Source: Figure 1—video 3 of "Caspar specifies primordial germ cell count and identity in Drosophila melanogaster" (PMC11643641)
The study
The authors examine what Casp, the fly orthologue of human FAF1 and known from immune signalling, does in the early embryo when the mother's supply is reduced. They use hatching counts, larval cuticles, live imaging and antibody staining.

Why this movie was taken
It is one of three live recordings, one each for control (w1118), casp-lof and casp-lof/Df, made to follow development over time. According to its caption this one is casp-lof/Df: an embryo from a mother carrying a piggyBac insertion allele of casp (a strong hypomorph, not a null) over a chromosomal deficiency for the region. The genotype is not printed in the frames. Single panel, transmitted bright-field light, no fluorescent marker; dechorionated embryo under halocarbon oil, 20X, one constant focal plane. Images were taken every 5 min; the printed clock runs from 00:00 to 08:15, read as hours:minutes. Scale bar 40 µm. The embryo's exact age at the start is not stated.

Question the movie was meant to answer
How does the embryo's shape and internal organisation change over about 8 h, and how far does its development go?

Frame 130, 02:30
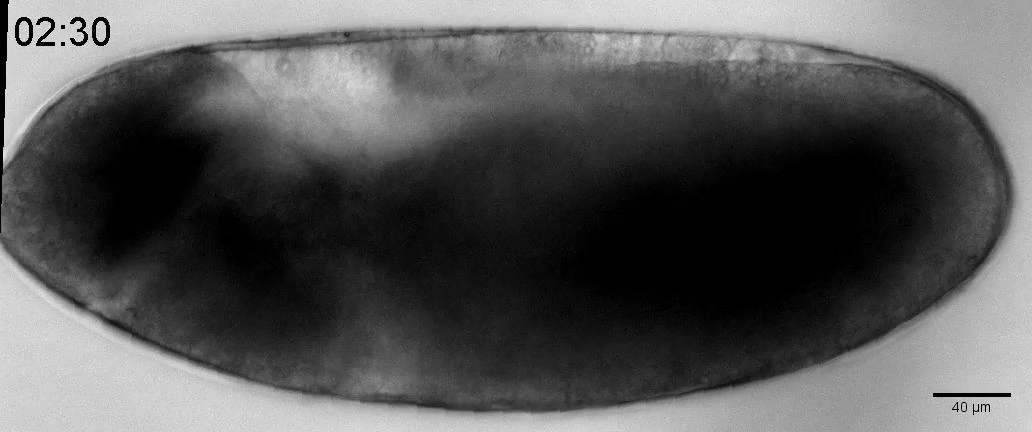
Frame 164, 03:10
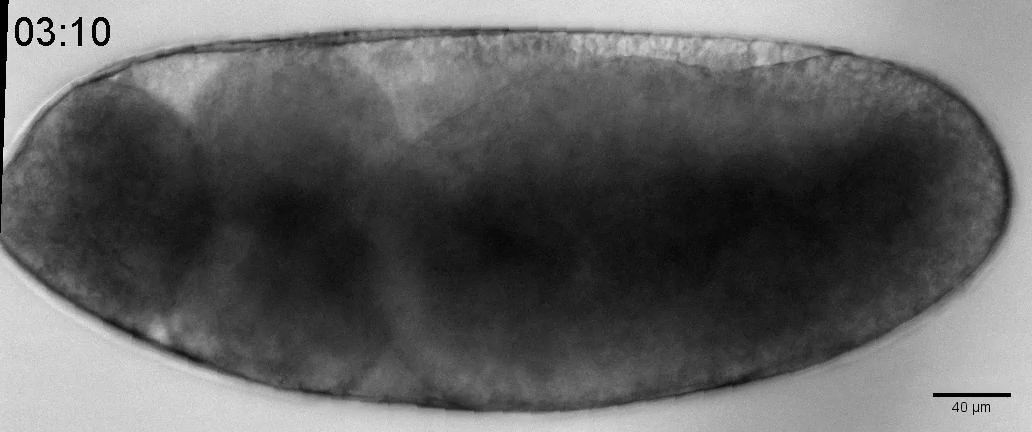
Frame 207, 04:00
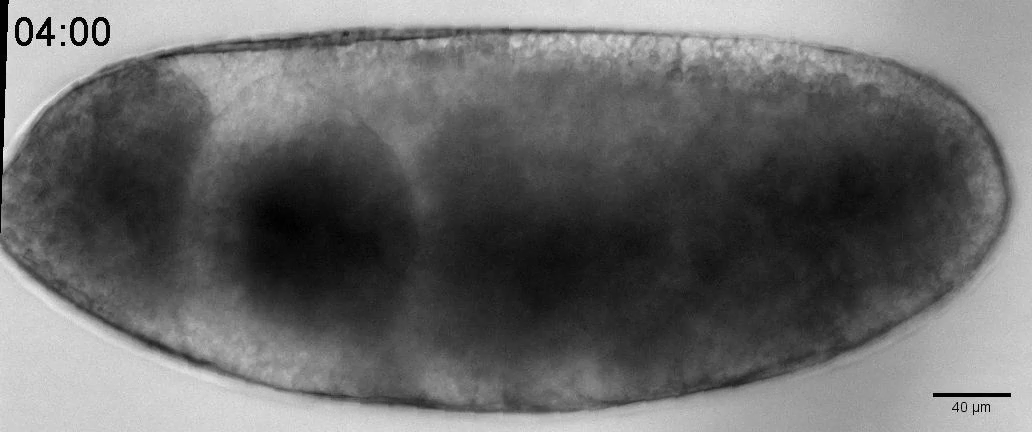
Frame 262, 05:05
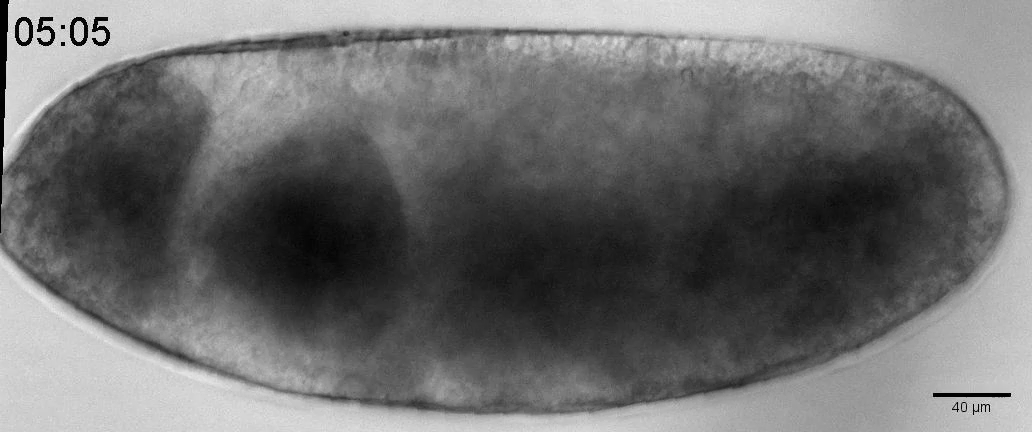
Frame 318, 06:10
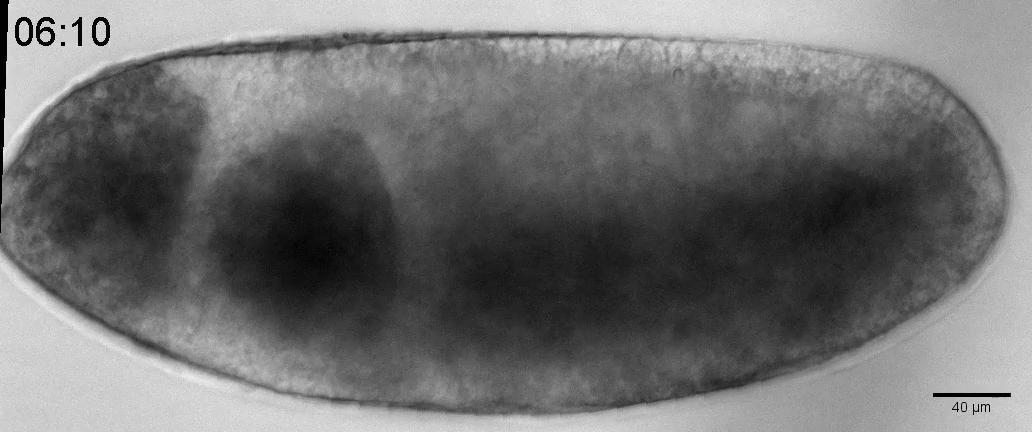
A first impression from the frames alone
The yolk is split into three compartments by two boundaries that stay in place for hours. Seen: an oblique cleft and then a transverse pale band appear at 02:30-02:35. The boundaries blur at 03:15-03:30, return near the same positions and remain to 08:15. Known: a normal embryo keeps a single central yolk mass through cellularization, and its cephalic furrow folds an epithelium near a third of egg length. Inference: the boundaries could be ectopic furrows lined by membrane, sheets of cells, or misplaced gastrulation-like folds in a partly cellularized embryo. Return at the same place favours a lasting structure over a passing flow pattern.

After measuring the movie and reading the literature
Stalled fly embryo's yolk splits into pieces
In two of two fly embryos short of their mother's Caspar protein, and not in the one control embryo, the yolk breaks into separate dark masses with pale gaps; in one of them two gaps held their places for almost an hour while the yolk around them still moved, but what the gaps are made of is untested.

Three limits come first. These movies carry no membrane marker, no dye test and one embryo per genotype. What the boundaries are made of, what causes them and whether loss of Caspar is responsible are untested.

A normal fly embryo wraps one central yolk mass in a cell layer and folds that layer at gastrulation. The w1118 embryo does so: a clear rim, an oblique furrow near 32% of egg length, and a yolk that never splits. The casp-lof/Df embryo starts without a visible rim and shows transient clefts at many places. Near 02:30, with the largest image change of the movie, separate dark masses appear. Yolk splits in 2 of 2 mutant embryos and 0 of 1 control, but the 20%/40% pair occurs in only 1 of 2 mutants; casp-lof has its main band near 34-39%.

'Stay in place for hours' holds only from about 03:40. Before that the boundaries wander (B1 14-28%, B2 36.5-45%), and texture is unstable almost everywhere. Onset is hidden by black yolk. Afterwards they sit at 19.7 +/- 0.2% and 40.2 +/- 0.8%, with contrast far above comparison columns.

I first read this persistence as mere stillness. Two new measurements went against that. At 03:40-04:30 the boundaries were stable (10-min texture correlation 0.54-0.68) while yolk inside the middle mass and just behind the second boundary changed (0.10-0.19). And casp-lof never comes to rest, yet its front stays stable (0.83-0.84 at 20-32%) beside moving material (0.02-0.13 at 44-68%), a step that w1118 lacks. My stillness measure also failed its control: w1118 changes as little while developing. So the first reader's preference for a lasting structure over a passing flow is supported for this embryo after 03:40, though a static high-contrast edge raises its own score.

I favour a physical interface of unknown nature, formed during failed gastrulation and later preserved as the embryo quietens. Smooth sharp edges allow membrane or cell sheets but do not show them. Two fixed, misplaced furrow sites are disfavoured because positions differ between embryos. A faint third band is no stronger than bands in w1118 and is dropped.

The source paper prints frames with these masses and reports arrest, irregular movement and blebbing, but I found no account of yolk partition. The nearest opened paper describes brief, shallow ectopic folds near the head. What remains is an undescribed detail of a reported phenotype, in very few embryos. Dye injected into one mass, with a membrane marker, in counted embryos of each genotype would decide it.

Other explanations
1. Frozen remnant: contractions split the yolk and stillness alone keeps it so. About 0.25. For: change falls several-fold after 04:30. Against: boundaries already fixed at 03:40-04:30 while the yolk beside them moves; casp-lof keeps moving.

2. Within the best account, membrane- or cell-lined partitions rather than clear cytoplasm or a yolk gel edge. About 0.3. For: smooth sharp edges and traversal of most of the depth from 04:00; rounded cell-like bodies or blebs about 15 um wide under the upper surface. Against: no line resolved as a membrane across the whole width; untestable here.

3. Misplaced cephalic furrow or ectopic gastrulation fold for one boundary. About 0.2. For: w1118 furrow is an oblique band near 32% at 01:00; B2 and the casp-lof band are in the general region. Against: positions disagree, B1 has no counterpart in w1118, and published ectopic folds are shallow and unfold fast.

4. Passing flow only. About 0.1. For: wandering at 02:30-03:30. Against: position SD 0.2-0.8% of egg length after 04:30.

5. Unfertilised, dying or injured egg, unrelated to casp. About 0.2. For: no clear cell layer at the start, one embryo each, w1118 lethality not zero. Against: the second mutant also splits; the paper reports 40% arrest.

6. Optical artefact. About 0.05. Steady background; black yolk limits only the onset claim.

Rivals 2, 3 and 5 can overlap with the best account; probabilities need not sum to one.

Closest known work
Nearest opened: PMC12527948 (passages). btd and eve mutants form late ectopic folds near the head-trunk boundary with variable position. Same: extra infolding near the head when the cephalic furrow fails. Differs: shallow epithelial folds in a cell layer, brief, with no yolk partition in the passages read.

PMC11643641 (source, opened in part): same movie and arrest; partition not described in what I read.

PMC13197460 (opened, passages): heat causes blastoderm holes and, in a minority, severe gastrulation defects with arrest; no yolk partition in passages read.

PMC1698916 (opened, passages): of 78 Pld-null embryos 37 had defects before or during cellularization, 15 abnormal gastrulation; no yolk masses in passages read.

PMC4958320 (dunk; opened, passages): cortical myosin in cellularization; 'yolk' appears only for zebrafish.

Left as new: separate yolk masses held apart by boundaries that stay while neighbouring yolk moves, in 1 embryo, with a similar step in a second. Search covered open papers by title and abstract; older mutant descriptions could be missed.

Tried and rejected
My first reading, that hours of persistence simply reflect arrest, was weakened by checks and is now a rival. Stillness as proof of arrest: failed its control, since w1118 gives equally low change. Front/rear independence from relative change in casp-lof: replaced by absolute and texture measures. Third boundary at 64-67%: no stronger than w1118 bands, dropped. Fixed position from onset: rejected. Position as a property of the genotype: not supported by casp-lof. Onset at 02:30: not datable through black yolk. Lamp artefact: rejected. Row-by-row ridge finding is noisy near the edges and in the active phase. The casp-lof band tracker jumps between two pale bands (34-45%, SD 3.2%), so its position is less certain. Membrane, dye exchange and embryo counts cannot be tested from these movies.

